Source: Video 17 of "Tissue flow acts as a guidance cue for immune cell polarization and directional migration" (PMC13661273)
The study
The authors culture pieces of Xenopus laevis embryo, the anterior ventral blood island (aVBI), on fibronectin-coated dishes. They film embryonic myeloid (EM) cells, the first immune cells of the embryo, and ask how these cells find their direction among other cells. An explant has a mesoderm part at its centre, from which EM cells come, and an ectoderm layer that lies on top and extends around it.

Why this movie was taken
It is one of several tests in which the substrate or adhesion of the explant is altered. Left panel: unscratched control. Right panel: scratched condition, in which the fibronectin around the explant was scratched away. Grey is transmitted light; magenta marks labelled EM cells (in this study usually by fluorescent dextran injected into the C1 blastomeres; the label is not stated for this movie). The printed clock runs from 00:00 to 20:00, read as hours and minutes, over 241 frames, so about 5 min per frame. Scale bars 200 µm.

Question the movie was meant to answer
Does removing the fibronectin around an explant change how the ectoderm extends, and how the EM cells within it move?

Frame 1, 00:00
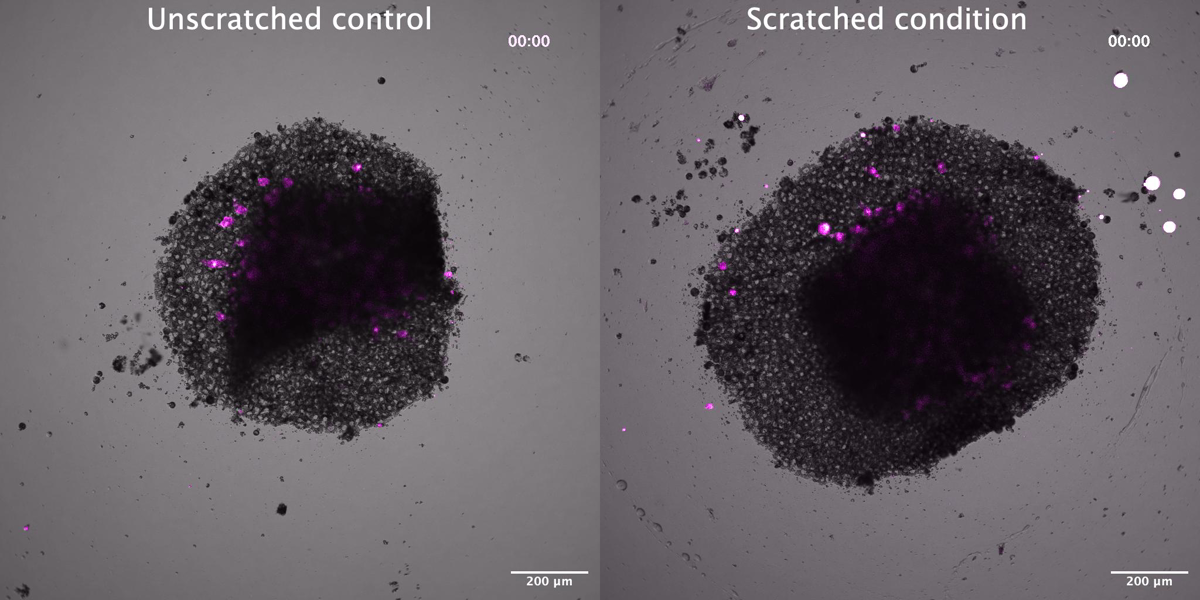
Each explant is a small two-tissue system. A thick core of mesoderm, opaque probably because its yolk-laden cells are stacked deep, supplies the embryonic myeloid (EM) cells, while a thinner ectodermal sheet covers it and reaches past it on all sides. In spreading epithelia generally, edge cells grip fibronectin through integrins, extend protrusions and pull outward, drawing the cells behind them along. EM cells are motile early immune cells that leave the mesoderm and crawl among other cells, so the moving, stretching ectoderm could give them a direction. Scratching away the surrounding fibronectin should deprive the ectoderm's edge of its foothold and test whether EM dispersal depends on that extension.

At the start, both ectoderms already form a compact skirt of closely packed cells with a fairly rounded outline, and curved score marks surround the scratched explant. Most clearly visible EM cells sit at or just beyond the mesoderm border, with a few farther out in the ectoderm; the faint label over the core probably comes from EM cells still buried there, dimmed by the tissue. Dispersal has therefore barely begun. The scratched explant starts wider, roughly 1 mm against 0.8 mm, so extension must be judged against each explant's own starting edge.

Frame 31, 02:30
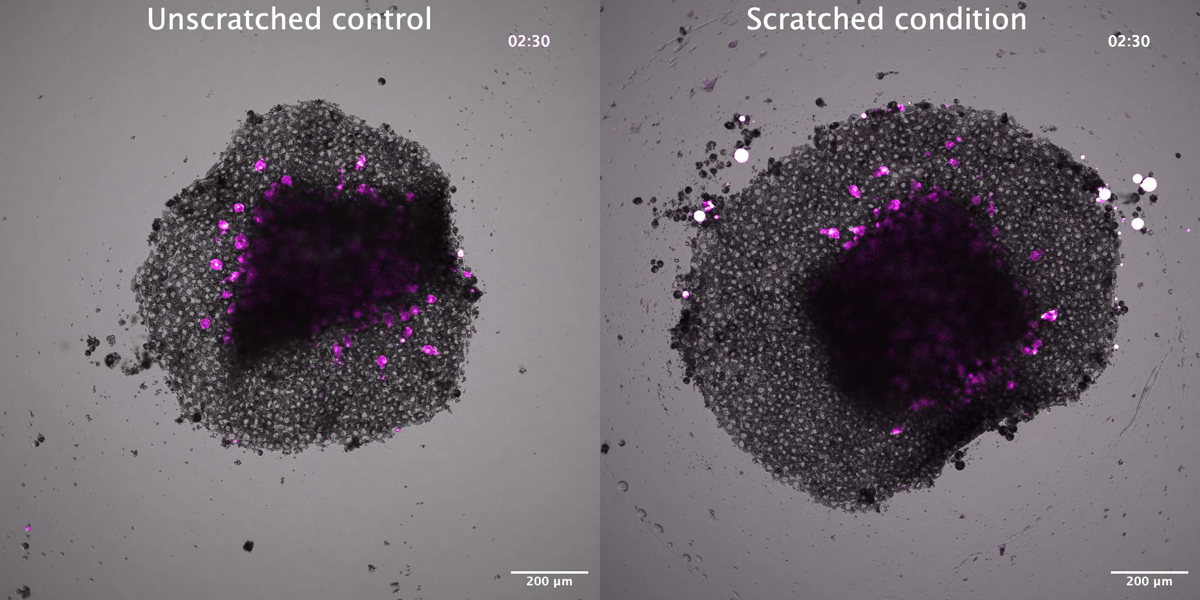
Both ectoderms are spreading, and so far scratching has not held the tissue back: each edge has moved out roughly 30–70 µm on most sides. The sheets behind the edges flow outward too, at about 15 µm/h in the control and up to 20 µm/h in the outer scratched sheet, so inner cells are pulled or pushed along rather than left behind. The control sheet becomes paler and its cells easier to resolve, consistent with flattening. Only the scratched explant's thick lower-right margin hardly moves. The scratched edge probably still rests on intact fibronectin inside the score marks, so the loss of foothold may not have been tested yet.

EM cells are meanwhile leaving the mesoderm. In the control, several emerge along the lower border and reach up to about 80 µm into the ectoderm; along the left border, they elongate and round up again. The scratched explant releases EM cells along its upper and right borders and at the lower right. On average, labelled cells in the sheet drift outward no faster than the ectoderm around them (about 11 against 12 µm/h in the control, 17 against 16 in the scratched explant). Single cells clearly move by themselves, but most of the early outward drift could be carriage.

The outlying labelled spots over the scratched ectoderm's left flank shifted or vanished within 25 minutes, so they were probably loose cells, not early dispersers.

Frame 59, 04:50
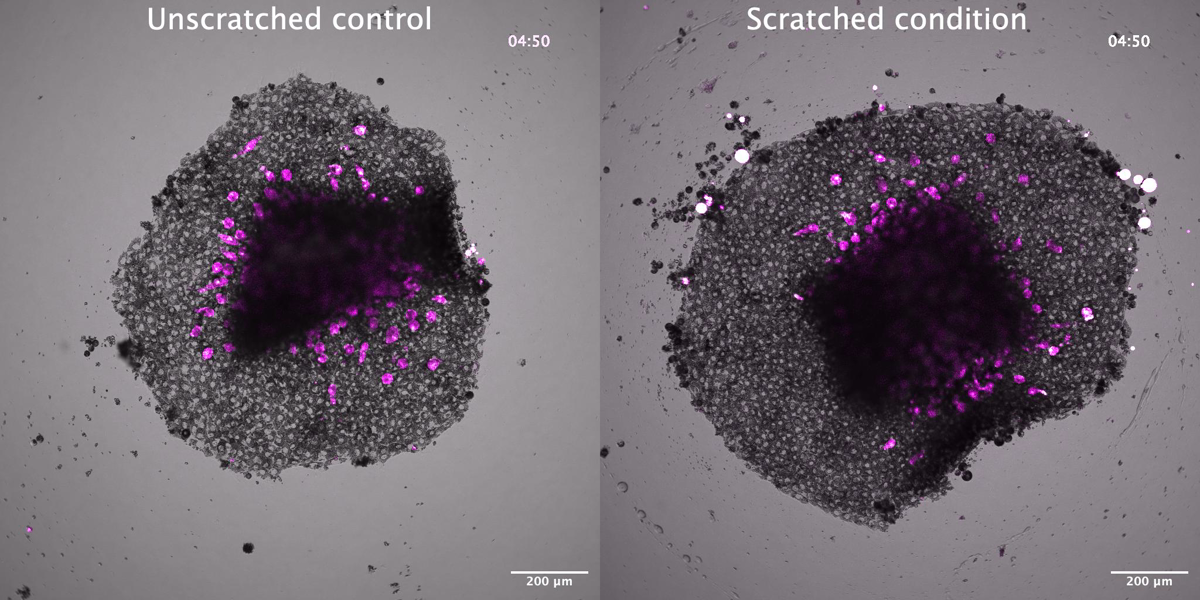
The scratched ectoderm now extends unevenly, the first sign that its outer cells may be losing grip. Its right and upper-right flanks still gain about 30–85 µm and its lower tip about 45 µm, but the upper and left flanks gain only 5–30 µm and come to rest by about 03:00–04:30, while the control edge keeps advancing 20–65 µm. Each stretch stops rather abruptly, and at a different time from its neighbours, as expected if it reaches stripped substrate, though the remaining fibronectin isn't visible. The lower-right margin stays dark and thick, probably folded or piled up.

EM cells keep leaving both mesoderms. In the control, they fill the lower ectoderm, the farthest about 150 µm out, and emerge along the left border in a dense row, many elongating across it. One cell above the control mesoderm moves about 90 µm outward, and one right of the scratched mesoderm about 100 µm, both faster than the sheet around them, so they probably crawl actively. They are the leaders, however: averaged over all tracked cells, outward drift still nearly equals that of the ectoderm (about 13 µm/h for both in the control, 11–12 against 10 in the scratched explant). EM cells thus seem to wander within a sheet that carries them outward. Scratching has not yet stopped their dispersal.

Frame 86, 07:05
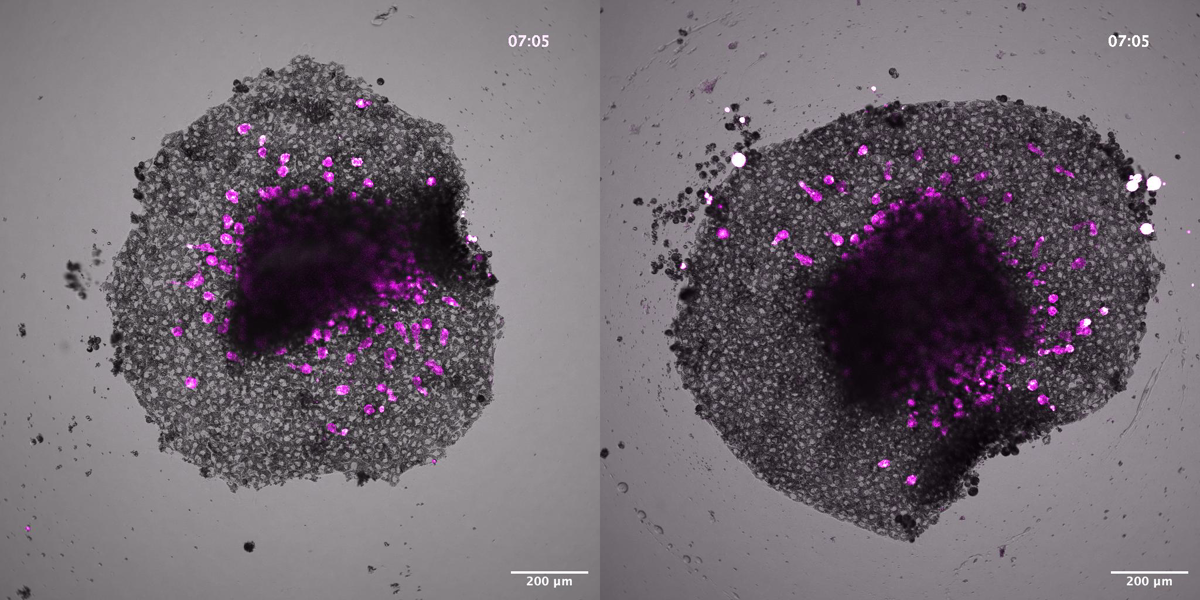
The control ectoderm keeps spreading at an unchanged pace, adding about 0.05 mm² per hour as in the previous interval, while more of the scratched edge comes to rest. The control gains some 15–65 µm depending on the side, most at its upper and upper-left edges. The scratched ectoderm holds still along its upper and left flanks but advances about 25–50 µm at its right and lower-right flanks and lower tip, probably where grip persists.

This begins to separate EM movement from tissue movement. In the control, tracked EM cells drift outward at about 12 µm/h, exactly as the ectoderm around them does, so carriage can account for their average progress even though single cells crawl: the leading cell below the mesoderm travels about 95 µm, and another at the lower-left corner some 90 µm, elongating then rounding up. In the scratched explant, the inner sheet has slowed to about 7 µm/h, yet EM cells still drift outward at 12 µm/h. The excess is their own movement, so an outward bias can exist without strong sheet flow. Single cells show it: two at the left border move roughly 80 µm toward the stalled left flank.

Two cells near the lower tip shift together by about 50–70 µm; the sheet there advances too, so carriage probably contributes.

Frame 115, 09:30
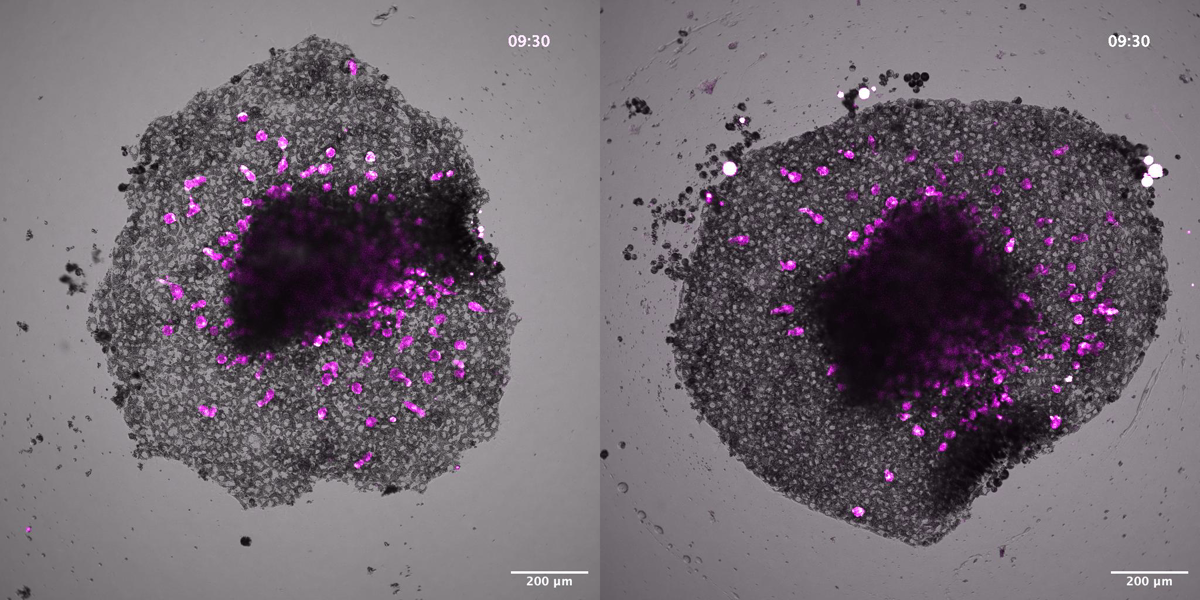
The two ectoderms diverge further, as expected if sustained spreading needs fibronectin at the edge. The control sheet gains about 20–55 µm at the same overall rate and its margin becomes lobed, probably because some edge groups pull harder. Most of the scratched outline is still, but not all: the middle of its right flank gains about 45 µm, coming to rest only near 09:30, and the dark lower-right notch moves out 50–60 µm and smooths, perhaps unfolding spare tissue.

EM cells keep dispersing in both. In the control, the leading cells above and below the mesoderm travel roughly 100 µm, the lower one nearing the rim although that stretch of edge hardly advances, and the left-border row spreads outward. In the scratched explant, cells travel about 80–110 µm toward the stalled left flank. The pair near the lower tip separates: one travels about 160 µm past its slow neighbour, which argues against shared carriage by the sheet.

Averaged over tracked cells, the scratched explant's EM cells drift outward at about 14 µm/h in a sheet moving at 7, whereas the control's barely exceed their sheet (13 against 11). EM cells thus crawl outward without concurrent edge extension, although they take somewhat less straight paths than in the control, and the earlier spreading could have left a lasting cue.

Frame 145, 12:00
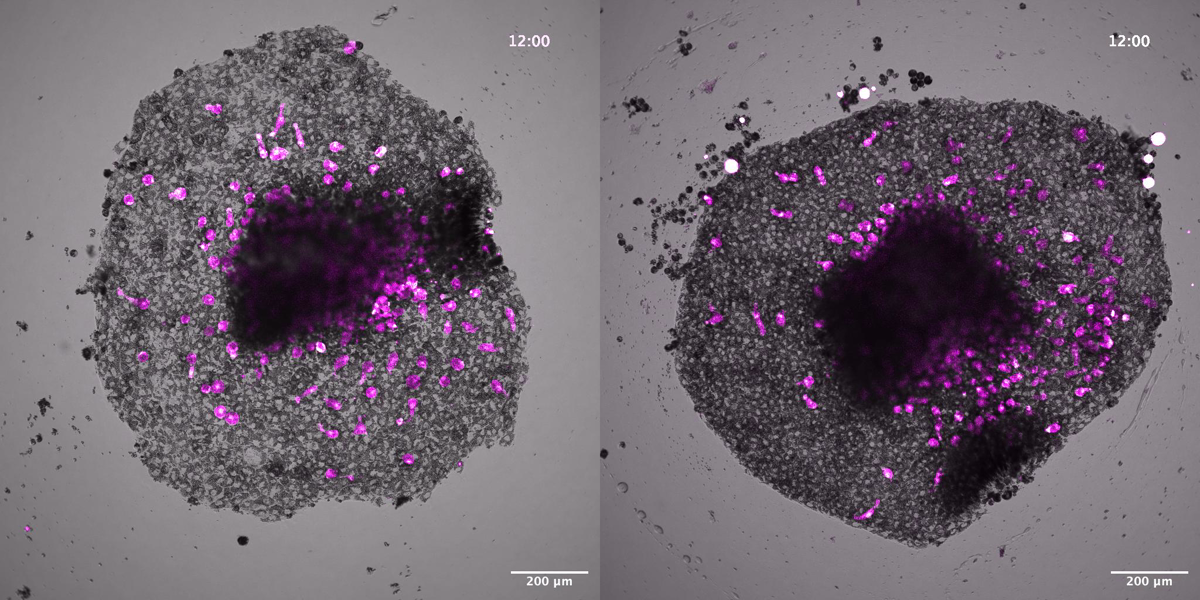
The scratched ectoderm's outline has now essentially stopped, except at the dark notch, which moves out another 50 µm. The sheet behind it has not: inner ectoderm still creeps outward at about 5 µm/h while the rim stands nearly still, so cells are packing up against an edge that no longer gives way. The control still expands on fibronectin. Its lower notch and upper-left flank advance about 50–75 µm and most other sides 20–40 µm, but its left bulge reaches its farthest point near 10:30 and then draws back by about 45 µm. Inner tissue there moves back with it, which suggests that a group of edge cells lost its grip and the tension behind it recoiled.

EM cells keep advancing through both, crawling at similar speeds. One crosses about 100 µm toward the control's left edge while that edge retreats, and several above the mesoderm stretch into thin radial shapes, consistent with active crawling. In the scratched explant, one travels roughly 170 µm in steady steps toward the stalled left flank, far more than the sheet beneath could carry it. The leader at the lower tip, however, shifts back and forth near the rim without net outward progress, perhaps confined where the ectoderm ends.

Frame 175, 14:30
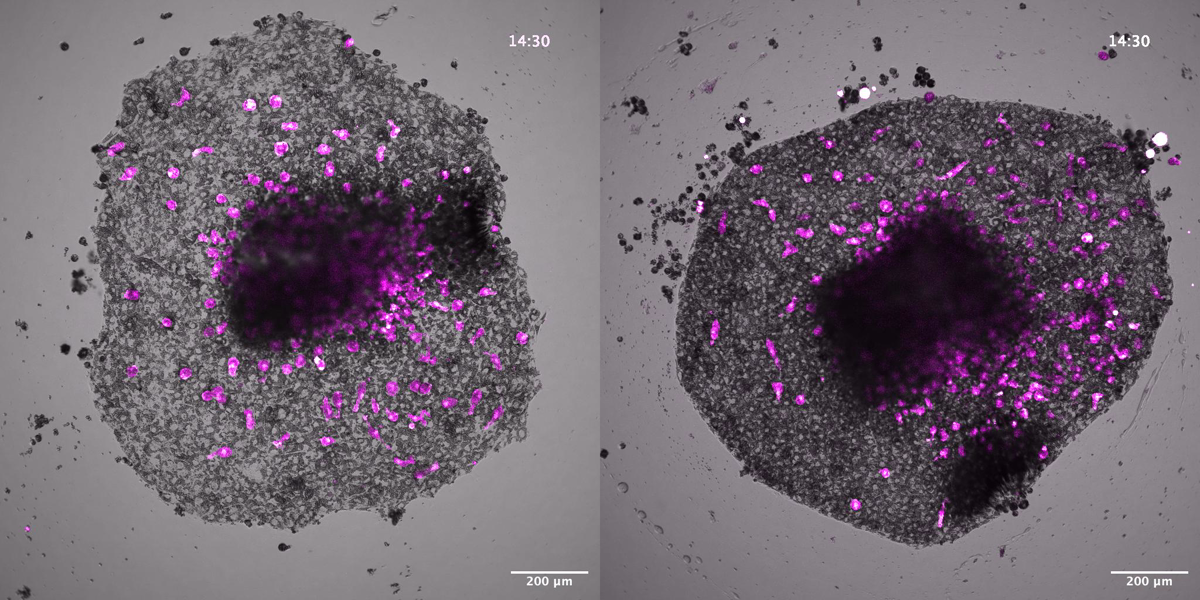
The two ectoderms still differ, though the control now begins to slow: it adds about 0.043 mm² per hour against 0.05 before. It gains roughly 30–45 µm at its upper-left, upper and lower-right edges, while its left side draws back another 20 µm and becomes indented, with darker creases in the sheet behind it, so groups of edge cells probably grip and let go in bouts. The scratched edge stays put except at the notch, which comes out by another 35–45 µm and is nearly level with its neighbours.

EM cells remain motile in both, but those near a rim increasingly turn or pause. In the control, two cells toward the upper left move outward about 85–110 µm alongside the advancing edge, while one near the lower rim appears to travel well over 100 µm sideways. In the scratched explant, two cells toward the upper-left flank gain roughly 90–110 µm while the sheet there hardly moves. Another beside the dark notch moves about 100 µm to the rim, yet the leader at the tip stretches along the edge and rounds up without net advance. The rim thus probably confines EM cells. One cell above the scratched mesoderm stays elongated in place for over 1.5 hours, so elongation alone doesn't prove migration.

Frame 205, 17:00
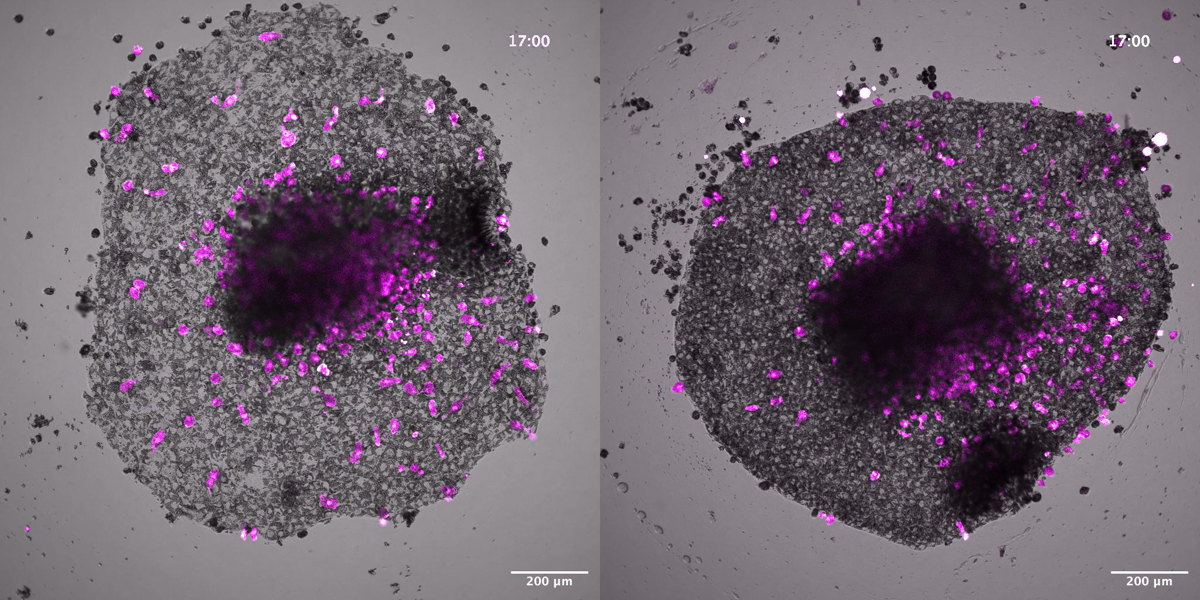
EM cells now reach the rim in both explants, showing that they can cross the ectoderm even when its edge is stationary. The control sheet spreads more slowly than before, about 0.03 mm² per hour, and stays pale. The scratched outline is fixed and its inner sheet has almost stopped flowing (about 2 µm/h), remaining darker and more closely packed, consistent with less flattening where the edge lacks fibronectin.

In this nearly still sheet, EM movement must be largely their own. One EM cell travels about 170–180 µm obliquely to the stalled left flank and rounds up at the rim; another, the former leader at the tip, ends at the lower-left rim about 100 µm away. Many also gather along the right and lower-right margin, strengthening the idea that the tissue edge slows or holds them. The hold is incomplete: labelled round cells lie just outside the control's upper-left edge from about 16:00, and near the scratched explant's right edge by 17:00. Unlabelled dark round cells collect outside both rims too, so the ectoderm or other tissue is probably also shedding cells.

Crawling is intermittent. Above the control mesoderm, one cell stays put for over an hour, then moves about 170 µm outward while the nearby edge gains little. Its neighbour stretches toward the upper left, reorients upward and shortens without net advance, probably extending and withdrawing protrusions.

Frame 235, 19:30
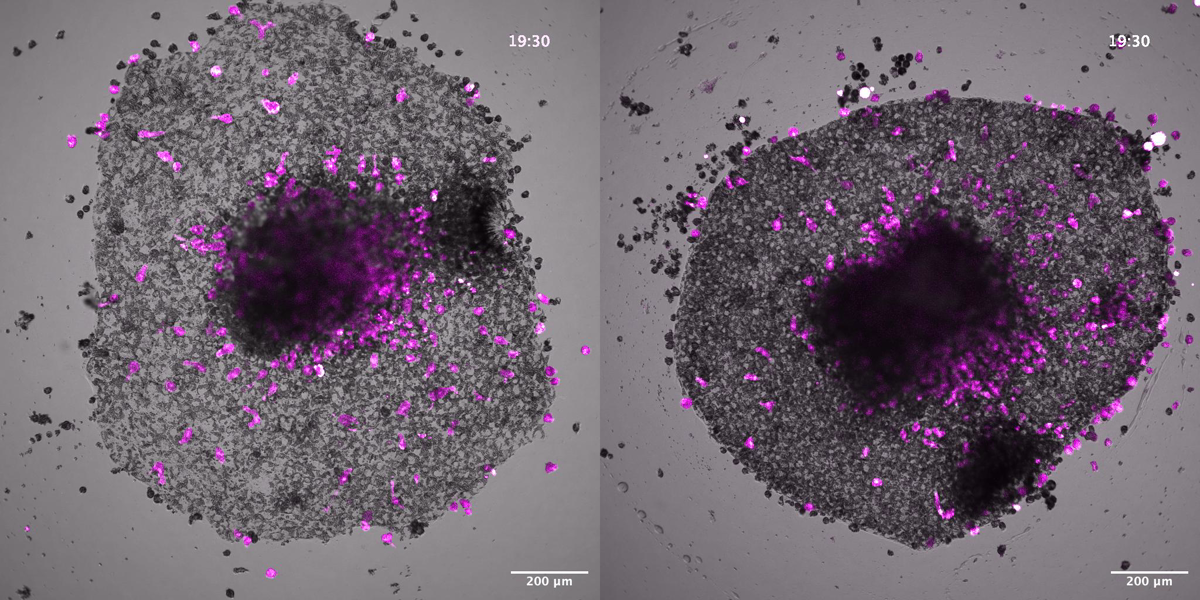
The control ectoderm still spreads while the scratched one does not. The control fills its lower-right concavity by about 50–60 µm, but its left edge barely moves. The scratched outline remains fixed and its sheet is now almost motionless.

The control mesoderm is still releasing EM cells late in the movie. A row emerges from its upper border and stretches radially into the ectoderm, while a cell ahead waits for nearly an hour, then travels roughly 150 µm outward where the edge gains little. This again fits intermittent crawling.

More EM cells now pass beyond the rim, in both explants. In the control, one leaves the lower edge in small steps over about two hours and ends about 80 µm outside; others exit on the right and at the upper left. In the scratched explant, labelled cells line the right and lower-right margins densely, many on its outer side, and a few lie 50–130 µm out on the scratched substrate. The rim is therefore a leaky boundary. Most escaped cells look rounded, and unlabelled round cells leave alongside them, so shedding is as likely as active exit. Within the scratched right flank, a dark patch containing clumped labelled cells has also appeared, perhaps a local thickening of the packed sheet.

Stalled extension has not prevented dispersal: EM cells there still drift outward at 5–6 µm/h in a sheet moving at about 1.

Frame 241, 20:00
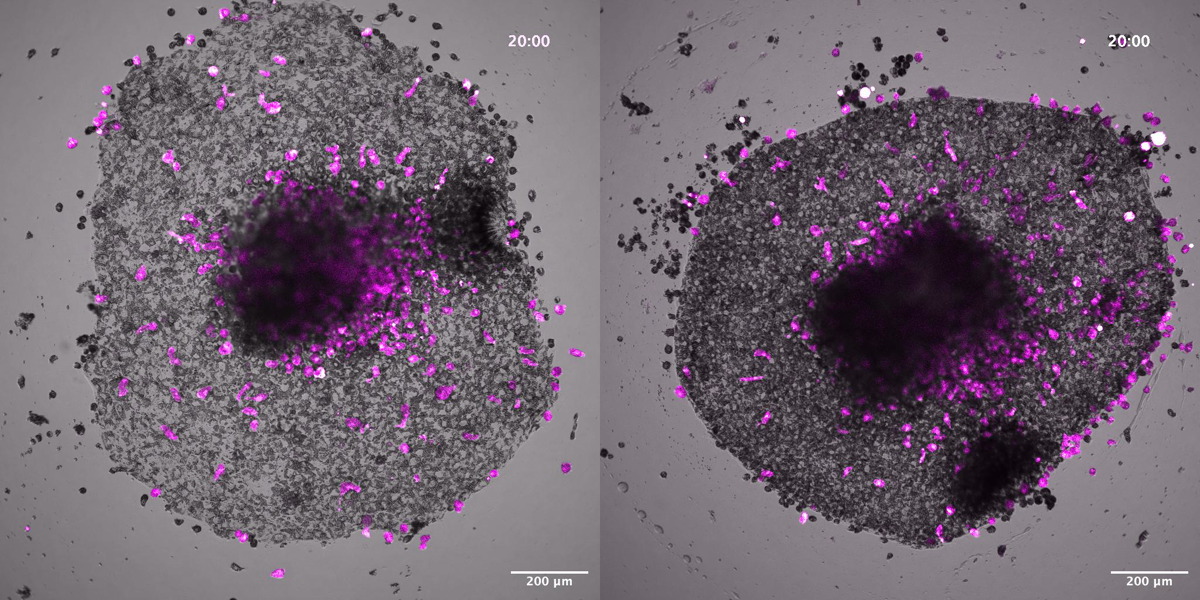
Neither ectoderm changes outline in this last half hour, but EM cells keep moving in both, so the two behaviours remain separable. In the scratched sheet, one cell below the mesoderm creeps about 70 µm toward the lower-left rim while its neighbour stays put, which points to self-propulsion rather than shared carriage. Labelled cells also gather beside the dark notch, many at or just past the rim. In the control, one rounded cell moves about 40–50 µm farther from the lower-right edge, while others already outside shift only slightly. Loss of cells past the tissue boundary is thus common to both explants, and unlabelled cells share it.

Over the whole movie, the control sheet grows about 2.6-fold in area, from 0.55 to 1.4 mm², the scratched one only about 1.5-fold, from 0.8 to 1.2 mm², mostly before it stalls. Fibronectin at the edge therefore seems to sustain ectodermal spreading. EM dispersal continues after spreading stops, but with a different make-up: in the control, average outward drift matched the flow of the sheet for most of the time, whereas in the scratched explant the cells' own crawling supplied most of it. One explant per condition, with early spreading in both, cannot exclude a lasting directional cue.

